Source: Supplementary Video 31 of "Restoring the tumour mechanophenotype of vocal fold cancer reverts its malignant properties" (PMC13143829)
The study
The authors compare non-cancerous human keratinocytes (HaCaT) with patient-derived vocal fold cancer lines from an early, mobile stage (T1, UT-SCC-11) and an advanced, immobile stage (T3, UT-SCC-103). They examine adhesion, motility and responses to mechanical stimulation.

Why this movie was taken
It belongs to a set filming monolayers of each line with control IgG or with antibodies blocking laminin-binding integrin subunits (α3, α6, α3 plus α6, or β1). Cell velocities were then measured by particle image velocimetry. This one shows T3 (UT-SCC-103) cells on plastic coated with collagen I and fibronectin, in growth medium with anti-α6 integrin antibody (P5G10, 10 µg/ml). Single panel, unlabelled transmitted-light greyscale images with no fluorescent marker. Incucyte S3, ×20, one image every 10 min for a stated 24 h; the printed clock runs from 0 h to 22 h 40 min. No scale bar. The IgG control is a separate movie.

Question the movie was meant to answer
How do cells in a T3 monolayer move, individually and relative to their neighbours, when α6 integrin is blocked, and does this movement change over time?

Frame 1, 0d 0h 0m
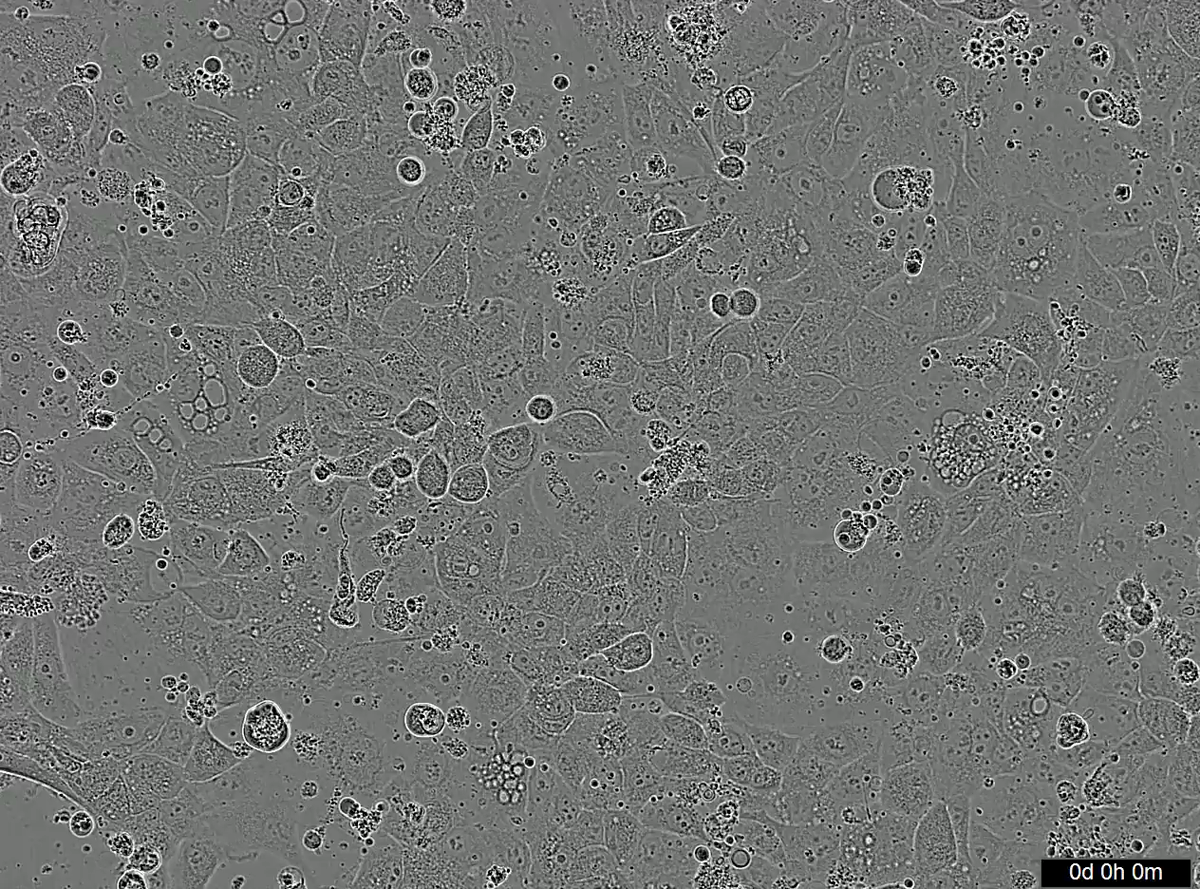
This is a sheet of advanced vocal fold carcinoma cells, whose movement reflects a balance between their grip on the matrix, their grip on each other, and actomyosin-driven protrusion and contraction. In squamous epithelia, α6 pairs with β4 to anchor keratin through hemidesmosomes, or with β1 to bind laminin. The coating here supplies collagen I and fibronectin, so α6 would mainly engage laminin that the cells deposit themselves, probably laminin-332. In normal keratinocytes, laminin-332 deposition continues when α3 and α6 are blocked, and α6 blockade alone does not stop attachment to purified laminin-332, where α3β1 dominates (PMC3341393). Collagen- and fibronectin-binding integrins and α3 should therefore remain available, and the test is whether cells then glide more freely, move together, or detach.

At the start the cells form a nearly confluent sheet, still widely spread and in contact, so α6 blockade has not stripped them from the substrate by this point. The sheet is heterogeneous: compact polygonal cells abut very broad, thin ones with visible nuclei and nucleoli, and several cells hold large clear vacuoles. Refractile rounded cells sit in or on it and could be mitotic, loosely attached or dying; granular, blebbed clusters are probably apoptotic remains. One cell trails a long thin tail, but its body is already beaded and refractile, so it is more likely a dying or dead cell still tethered than a migrating one. A single frame cannot show speed or coordination, nor attribute the debris to the antibody.

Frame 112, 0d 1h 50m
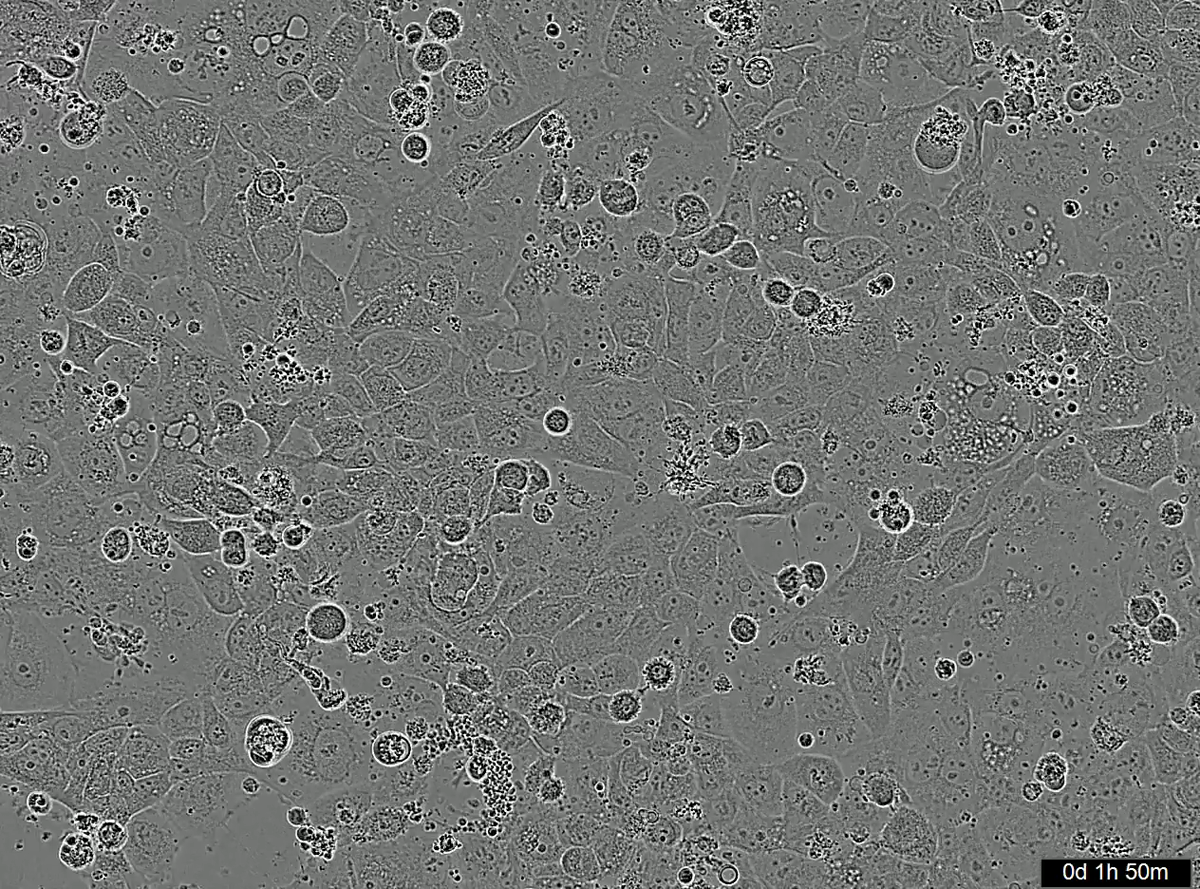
The sheet is mobile from the outset: the T3 cells continually change neighbours and shape while most stay spread, so adhesion through other receptors, probably collagen- and fibronectin-binding integrins, still supports traction. Recognisable vacuolated cells and riding rounded cells shift by up to about a cell width in nearly two hours, but in different directions across the field. That argues against a uniform stage drift and suggests local streams rather than one coordinated flow.

Adhesion and contraction turn over quickly. Beside the tailed body, a spread cell pulled in over about 40 min, leaving thin retraction fibres, then became round and stayed so; this is mitotic entry or detachment. A few rounded cells showed a central bar suggesting a metaphase plate at about 50 min, so some rounding is probably division. Small smooth gaps have also opened between cells.

The most abrupt change is a death: a cell packed with vesicles in the lower sheet kept its form until about 1h 30m, turned granular by 1h 40m, and had scattered into a trail of bright granules by 1h 50m. It never rounded first, which fits rupture or secondary necrosis as well as apoptosis. Only the IgG control could link this to α6 blockade.

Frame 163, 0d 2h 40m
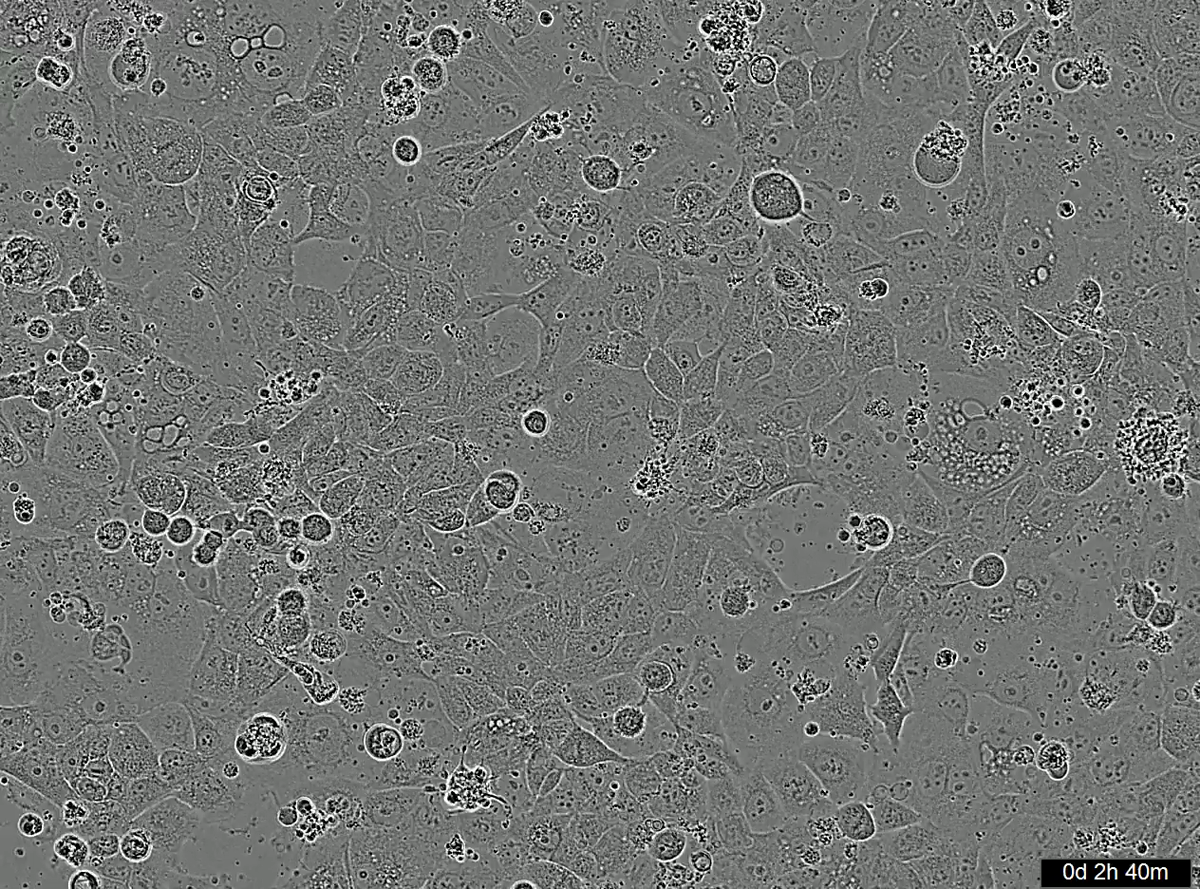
Cells in the sheet are rounding, dividing, re-spreading and dying as they move, so α6 blockade has not stopped these cells from dividing or re-adhering. The large round cell beside the beaded one split within 10 min into a tight cluster, soon clearly two bodies. That settles the earlier mitosis-or-detachment question in favour of mitosis.

At the rim of the smooth gap, two round cells flattened and extended thin processes by about 2 h 10 min. They are probably daughters rebuilding adhesions, plausibly through collagen- and fibronectin-binding integrins. Conversely, a broad polygonal cell in the upper sheet contracted into a large sphere over about 30–40 min, consistent with mitotic rounding, and a spindle-shaped cell beyond the gap rounded more quickly.

Death looks different: a spread polygonal cell near the sheet's margin of view shrank into a blebbed, granular cluster by about 2 h 20 min, probably apoptosis. The gap persists, reshaped by its neighbours, and no sheet-wide flow is evident.

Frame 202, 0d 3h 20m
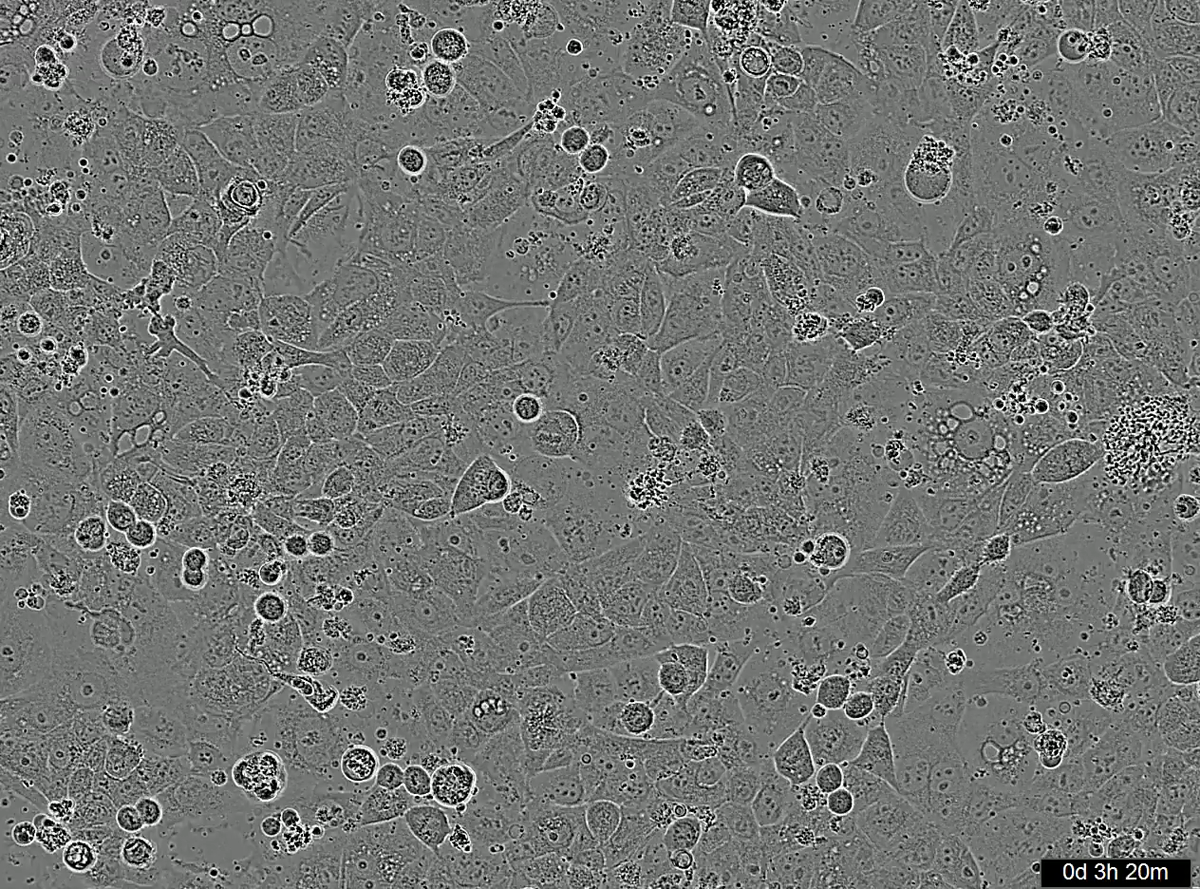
Several rounded cells complete division and their daughters re-spread at different speeds, so α6 blockade still leaves adhesion good enough to rebuild spreading within tens of minutes, plausibly through collagen- and fibronectin-binding integrins. The large sphere in the upper sheet split by about 3 h, which confirms it as mitotic; one daughter now has pointed, anchored corners while its sister stays round. The quickly rounded cell beyond the gap also divided by 3 h, and its daughters separated and became spindle-shaped within 20 min. Another round cell near the beaded one, and cells in the lower sheet, have newly become pairs.

The smooth gap has been largely filled, probably by neighbours and returning daughters spreading thin lamellae over free matrix. Near the left side, a spread cell contracted into a dark, branched body still tethered by processes, so its fate is open. Vacuolated cells shift only modestly and not all in one direction, again favouring local rearrangement over sheet-wide flow.

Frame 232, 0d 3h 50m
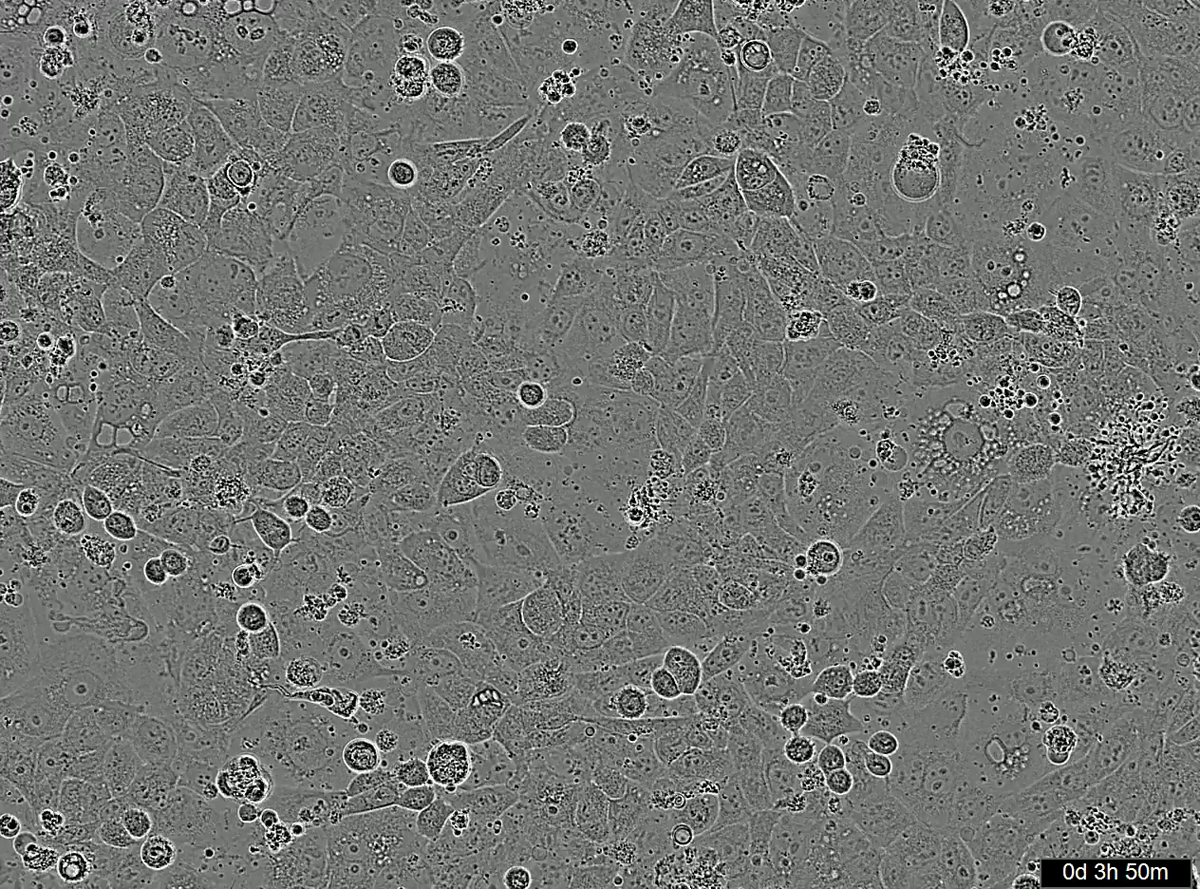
The T3 sheet keeps cycling cells through rounding, division and re-attachment, so grip is released and rebuilt locally while α6 is blocked. In the upper sheet, the round sister flattened against its anchored partner within about 10 min; the two daughters now lie side by side in the sheet. Beside the granular spheres in the lower sheet, two round daughters grew angular corners by 3h 30m and then flattened at unequal rates, probably as actomyosin tension fell and new collagen- and fibronectin-binding adhesions formed.

Elsewhere, a large mid-sheet sphere became two bodies by 3h 40m, and two contracted triangular cells at the lower right rounded and became pairs by 3h 50m. The dark branched body on the left re-spread: by 3h 30m it was a flat angular cell with the same long processes, and by 3h 50m it had merged into the sheet. Its collapse was therefore a reversible contraction around adhesions it never gave up, rather than death.

Vacuolated cells at the upper left moved outward while a counterpart at the lower right barely moved, so motion still varies regionally.

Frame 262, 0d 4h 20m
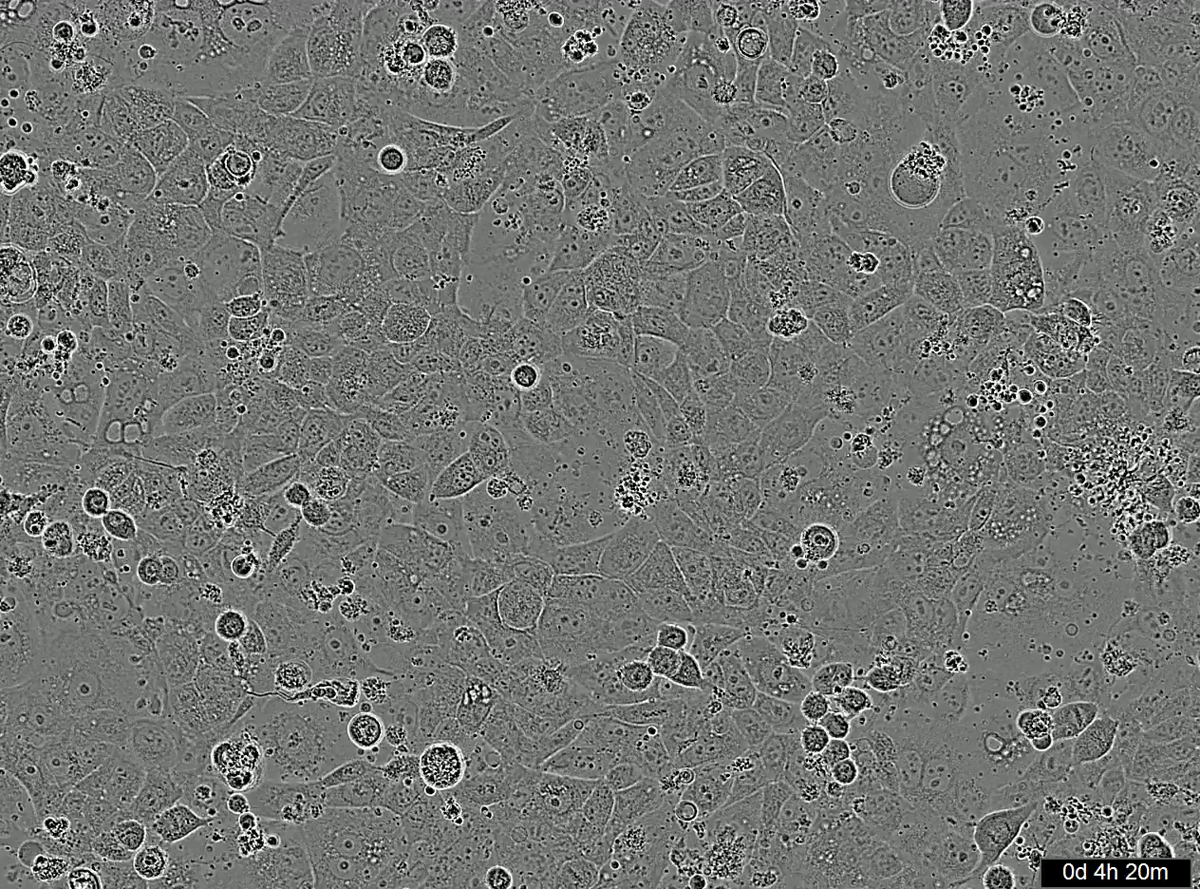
The T3 sheet is running grip release and rebuilding in neighbouring cells at once, so α6 blockade still has not interrupted the mitotic adhesion cycle. Among the round cells in the lower sheet, an angular cell drew in by 4h 0m, rounded with a central bar suggesting a metaphase plate at 4h 10m, and was two smaller bodies by 4h 20m. A larger round cell in the lower central cluster also split by 4h 0m, while the mid-sheet pair from 3h 40m flattened back into the sheet.

Contraction can be quick without division: beside the granular cluster at the lower right, two thin cells pulled in to angular, thicker shapes by 4h 10m and stayed so. Actomyosin tension outpacing adhesion, or early mitotic rounding, would both fit.

The heavily vacuolated cell stays spread and keeps its vacuoles, while the starburst of granules beside it loosens and disperses, probably cell remains moved by cells beneath. Round cells shift unequally, some hardly at all, so movement remains local.

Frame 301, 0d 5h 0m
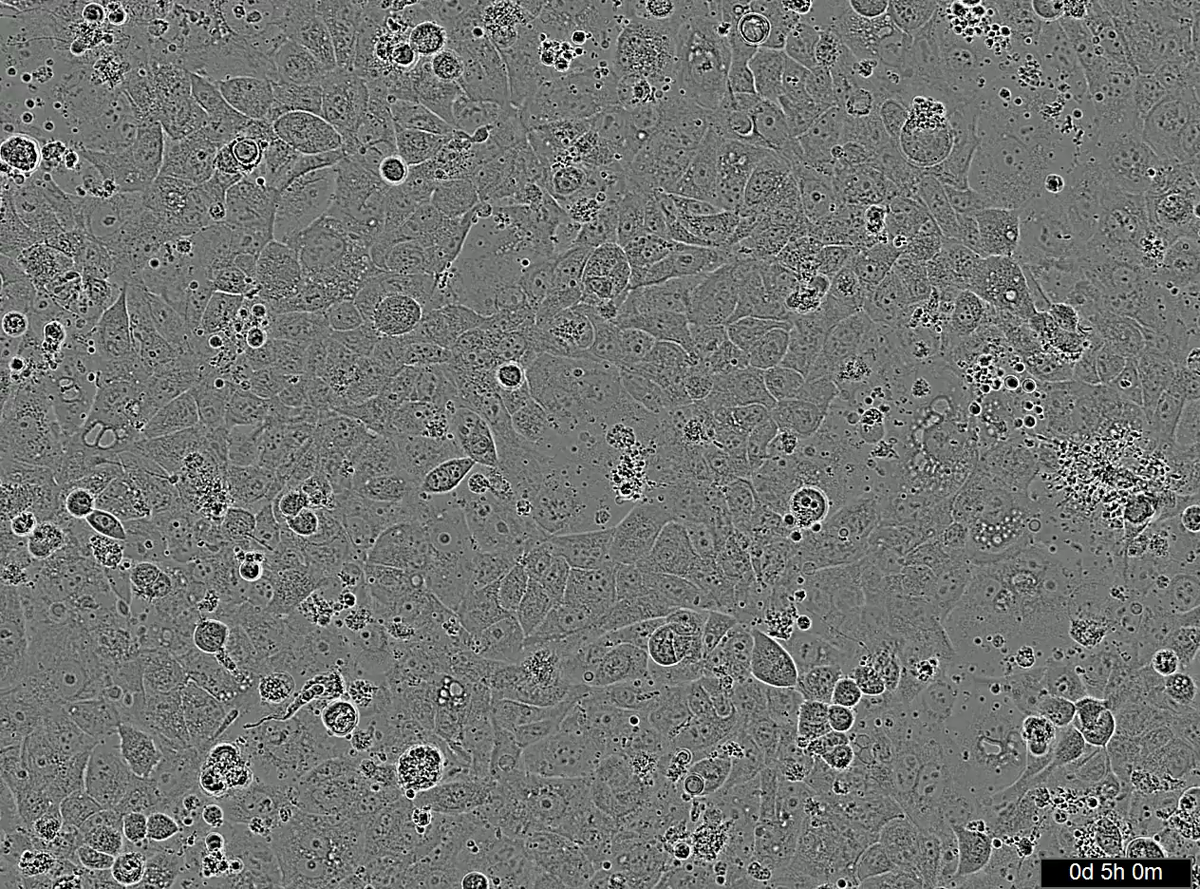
The T3 cells keep letting go and re-adhering while α6 is blocked, and flattening can match contraction in speed. In the lower central cluster, most of the compact bodies, including recent daughters, became angular and flattened within about 10–20 min, leaving one rounded granular cell among spread neighbours. Nearby, a flat cell pulled into a thick teardrop by 4h 30m and stayed that way, still tapered and attached. Another beside the granular cell at the upper right became compact and angular by 4h 40m. Both fit actomyosin tension locally exceeding adhesion, or slow mitotic entry; neither has divided.

Below the heavily vacuolated cell, a spread cell's small clear vesicles became larger and more distinct, perhaps by macropinosome or endolysosome swelling, though a focus change could contribute. It remains attached.

Many cells on the left moved up to about half a cell width leftward, and some near the top moved upward, while lower-right cells barely moved. This suggests regional streaming, with cells carried alongside neighbours, rather than uniform flow.

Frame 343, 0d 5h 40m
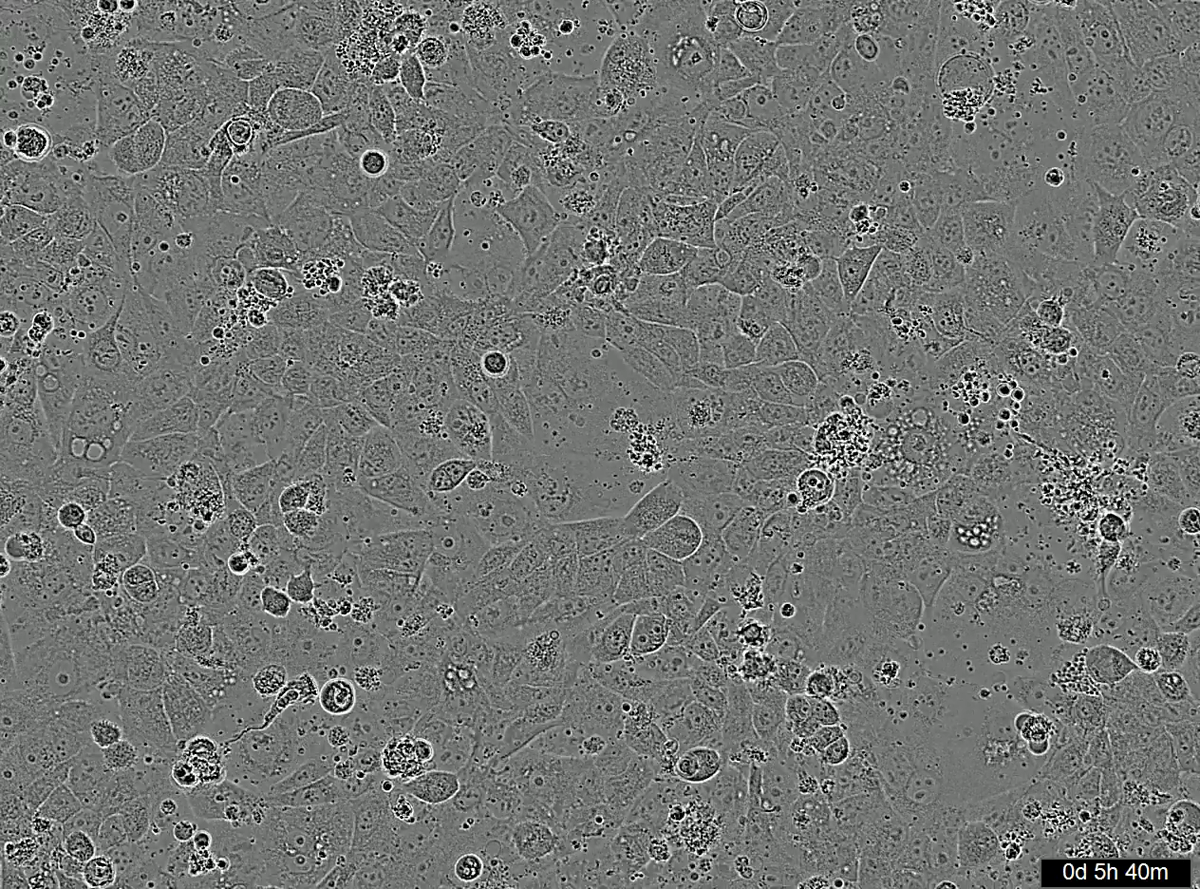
Violent blebbing becomes more prominent than in the last intervals, but it marks at least two different processes. Above the rounded cell beside the heavily vacuolated one, a granular cell that was still spread became a mass of blebs between 5h 20m and 5h 30m without rounding first, and remains so: most likely death. In contrast, the mid-sheet sphere stayed round until 5h 30m and then became two rough bodies, and the thick teardrop reported earlier rounded to an ovoid by 5h 30m before giving way to rough, blebbed bodies. Both resemble the upper-sheet division at 2h 50m, so a blebbing division is at least as likely as death. A lower-left cell has completed that course: blebbed at 5h 20m, it was a pair at 5h 30m. In cytokinesis, polar blebs release pressure raised by the contractile ring (PMC6933522).

Below the vacuolated cell, the clear vesicles enlarged and became fewer, favouring fusion or swelling over focus alone.

Near the mid-sheet, a flat cell contracted and rounded within about 30 min. Many left-side cells drift left, but a central debris cluster moves the other way, so motion remains regional.

